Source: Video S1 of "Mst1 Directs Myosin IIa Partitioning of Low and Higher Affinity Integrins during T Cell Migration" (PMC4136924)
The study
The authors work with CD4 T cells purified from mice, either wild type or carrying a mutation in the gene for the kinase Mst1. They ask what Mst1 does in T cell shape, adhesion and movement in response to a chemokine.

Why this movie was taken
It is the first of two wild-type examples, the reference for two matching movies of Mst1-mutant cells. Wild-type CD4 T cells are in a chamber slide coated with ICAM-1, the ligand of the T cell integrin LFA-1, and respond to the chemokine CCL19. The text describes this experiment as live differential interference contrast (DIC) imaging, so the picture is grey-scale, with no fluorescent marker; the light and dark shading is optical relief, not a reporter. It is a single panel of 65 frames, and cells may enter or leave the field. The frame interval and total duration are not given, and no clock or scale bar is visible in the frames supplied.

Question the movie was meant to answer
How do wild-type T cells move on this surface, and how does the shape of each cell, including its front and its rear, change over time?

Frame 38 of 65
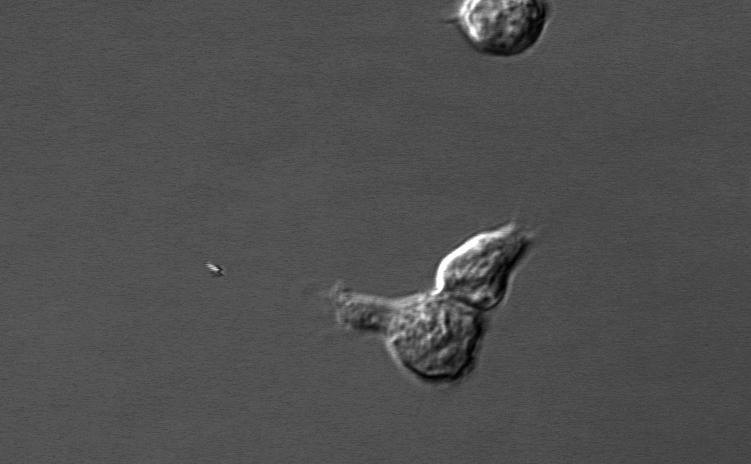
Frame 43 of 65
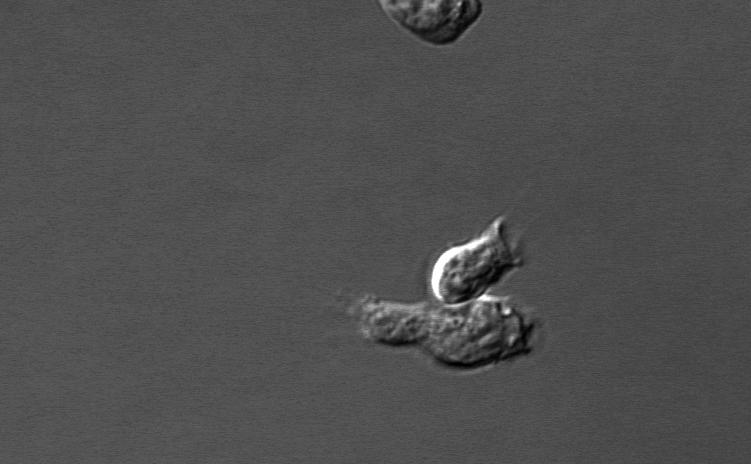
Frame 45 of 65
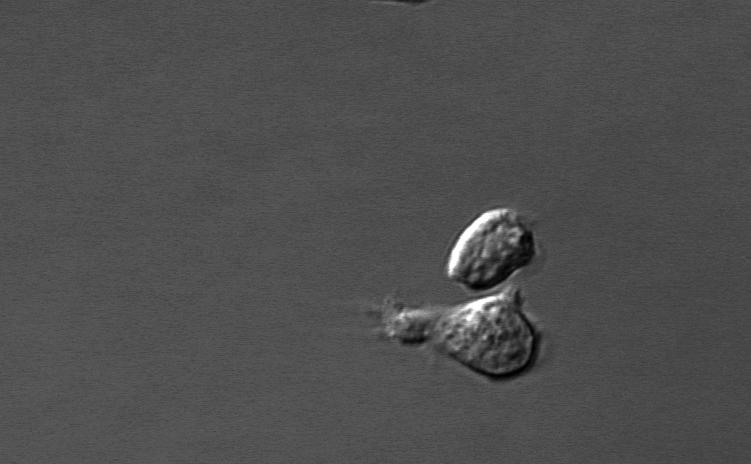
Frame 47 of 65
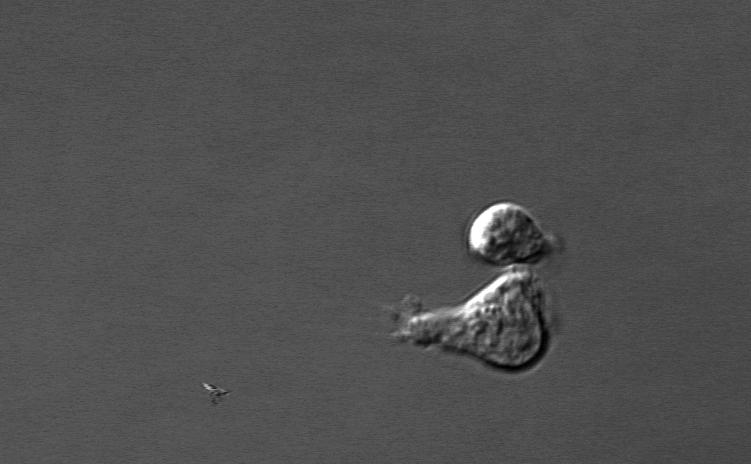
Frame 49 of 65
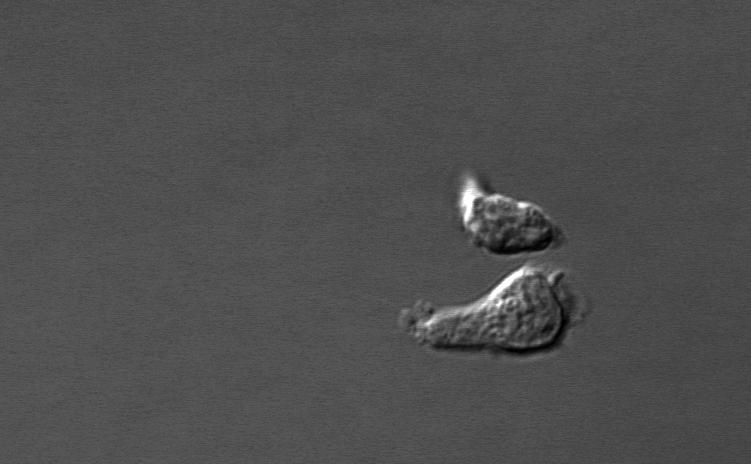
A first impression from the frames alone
The second cell completes a near-180 degree polarity inversion across the collision, through a rounded intermediate. At frame 38 the front presses on the first cell and the forked, thread-bearing rear points away. At frames 58-60 the ragged or spiked front lies on roughly the former rear side, and the new knob lies on roughly the former front side. Between these the cell shifts toward its old tail (43-47), elongates with a raised spike at the old front (48-49), rounds (50-52) and then extends (54-58). The notes treat the reversal as abandoned at frame 51 and the later polarity as a fresh event, but the endpoints look like one interrupted reversal. This also weakens the summary's idea that the rear keeps its side of the cell and selects the front. Cause is inferred: contact, the anchored old tail, or chance.

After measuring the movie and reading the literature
A T cell swaps ends after a collision
In one filmed collision, a small T cell that ran head-first into the side of a larger one ended up with its front where its tail had been; the old tail began to spread before the cell rounded up and set off again, but whether the contact caused this is untested.

Three things this movie cannot test come first. There is no uropod marker, so we cannot see old tail become new front. There is one collision, so contact as the cause cannot be tested. And the texture test for body rotation is not decisive. What follows describes one small cell in one collision; its partner did not reverse, so one of two colliding cells did.

The small cell does end up facing the other way. It travels down and left and meets the flank of the larger cell front-first, with a forked tail and fine threads trailing up-right. By frames 57-60 the ragged end lies up-right, and by 60 a small knob sits down-left. The long axis is 29 degrees at frame 38 and 26-29 degrees at 57-60, so the ends are swapped.

The order of events differs from the first reader's account. In frames 39-42 the blocked body rounds while the tail stays stretched. In 42-45 the tail base widens into a ruffled fan and the cell moves toward it: displacement flips from down-left to up-right while the axis stays within 28-34 degrees. The rounded stage at 50-55 comes afterwards. There the axis has swung by about 80 degrees, out-of-focus spikes rise on several sides and the cell briefly steps back toward its old front side. Then it extends up-right again. I read an early exchange, a spell of weak polarity, and a re-extension; the last may be a fresh choice.

Several measurements speak against an active, contact-driven reversal. In frames 43-47 the small cell's rightward motion equals the larger cell's (34 against 35 pixels), so it may be carried; only its upward motion (27 against 6 pixels) is clearly its own. Recoil along the anchored tail may explain the first steps. In the texture test a turn of -120 degrees fits frames 41-42 almost as well as zero. Debris shows that flow is present.

In three other movies I saw no reversal, but also no comparable collision, so this is not a control. A contact-free wild-type cell in Video S2 rounds and shifts its protrusions, so chance remains a live rival.

The paper uses this movie to show that wild-type cells do not form long uropods; the text I read and Figures 2-4 do not mention the event. Rear-to-front reversal is known in weakly polarised neutrophil-like cells (PMC8595366), and reversal on contact in hemocytes (PMC4398973). What is left as new is a single unmarked T cell example, useful as a prompt to count such collisions.

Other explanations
1. Body rotation or swivel (about 25% for 38-45; about 50% contributing in 45-51). For: cell 2 looks loosely attached in 46-53, with out-of-focus spikes, and its axis swings about 80 deg in 45-50. Against: the axis is fixed before that and the tail is seen spreading. Not excluded by texture.
2. Carriage by cell 1 (contributes, about 40%; sole cause about 10%). For: in 43-47 cell 1's centroid moves +35 px in x and cell 2's +34 px, so their x offset is constant (+24 to +23). Against: cell 2 also moves 27 px up while cell 1 rises 6 px, and a dark gap opens by 45.
3. Fluid flow on a weakly held cell (about 10%). For: debris drifts right and down. Against: cell 2 moves up.
4. Elastic recoil on the anchored tail with no polarity change (about 30% for the first steps, 43-44). For: threads persist on the tail to 43. Against: ruffling at that end by 44-45 and travel beyond it.
5. Two separate events, polarity lost and then freshly chosen (about 40% for the final state). For: several spikes, near-round shape and backward steps in 49-55; the contact-free S2 cell also rounds and shifts protrusions. Against: ruffles lie on the right side both in 46-47 and in 54-57.
6. Chance timing at contact (about 40%): cannot be tested with one event.

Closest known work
Nearest opened: PMC8595366, front-rear reversal of neutrophil-like HL60 cells in channels on receptor activation at the rear; weakly polarised, slow cells reverse, strong rears resist through myosin II, and transient stimulation gives partial or abandoned reversals. Same: rear turns to front, with stalling and incomplete outcomes. Differs: optogenetic trigger, confinement, no collision, not T cells.
PMC4398973 (opened): Drosophila hemocytes collide, retract lamellae and repolarise away (contact inhibition of locomotion); no repulsion when a hemocyte hits another's rear or a static cell's lamella. Same: contact, front retraction, new protrusion away. Differs: both partners respond there; here 1 of 2.
PMC2276041 (opened by keyword): review of T cell migration in 3-D matrix with rapid directional oscillations; no passage on collision reversal returned.
PMC3995717 (opened by keyword): motile CLL lymphocytes make transient contacts; no end exchange in the returned passages.
PMC10562802 (opened by keyword): naive T cells and CCL21; nothing on reversal returned.
PMC10150694 (not opened; abstract opening only): HL60 cells choosing between competing fronts.
Left as new: one unmarked wild-type mouse CD4 T cell on ICAM-1 shown frame by frame through such an exchange at a collision. My searches found no such case, but cover titles and abstracts only.

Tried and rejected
Automatic watershed separation of the two cells failed in contact frames (straight false borders, area jumps) and its numbers were discarded; hand-drawn cuts replaced it. The cell-to-cell gap in a check is fixed at 3.2 px by the masking and was not used. Texture rotation is reported but not decisive. Repeated frames: frame differences of 4.3-5.8 show no duplicate. Rounding at 50-52 as the intermediate of the reversal: rejected, because the old tail was already the broad, ruffled end by 45. Not done: counting reversals frame by frame in all contact-free cells.

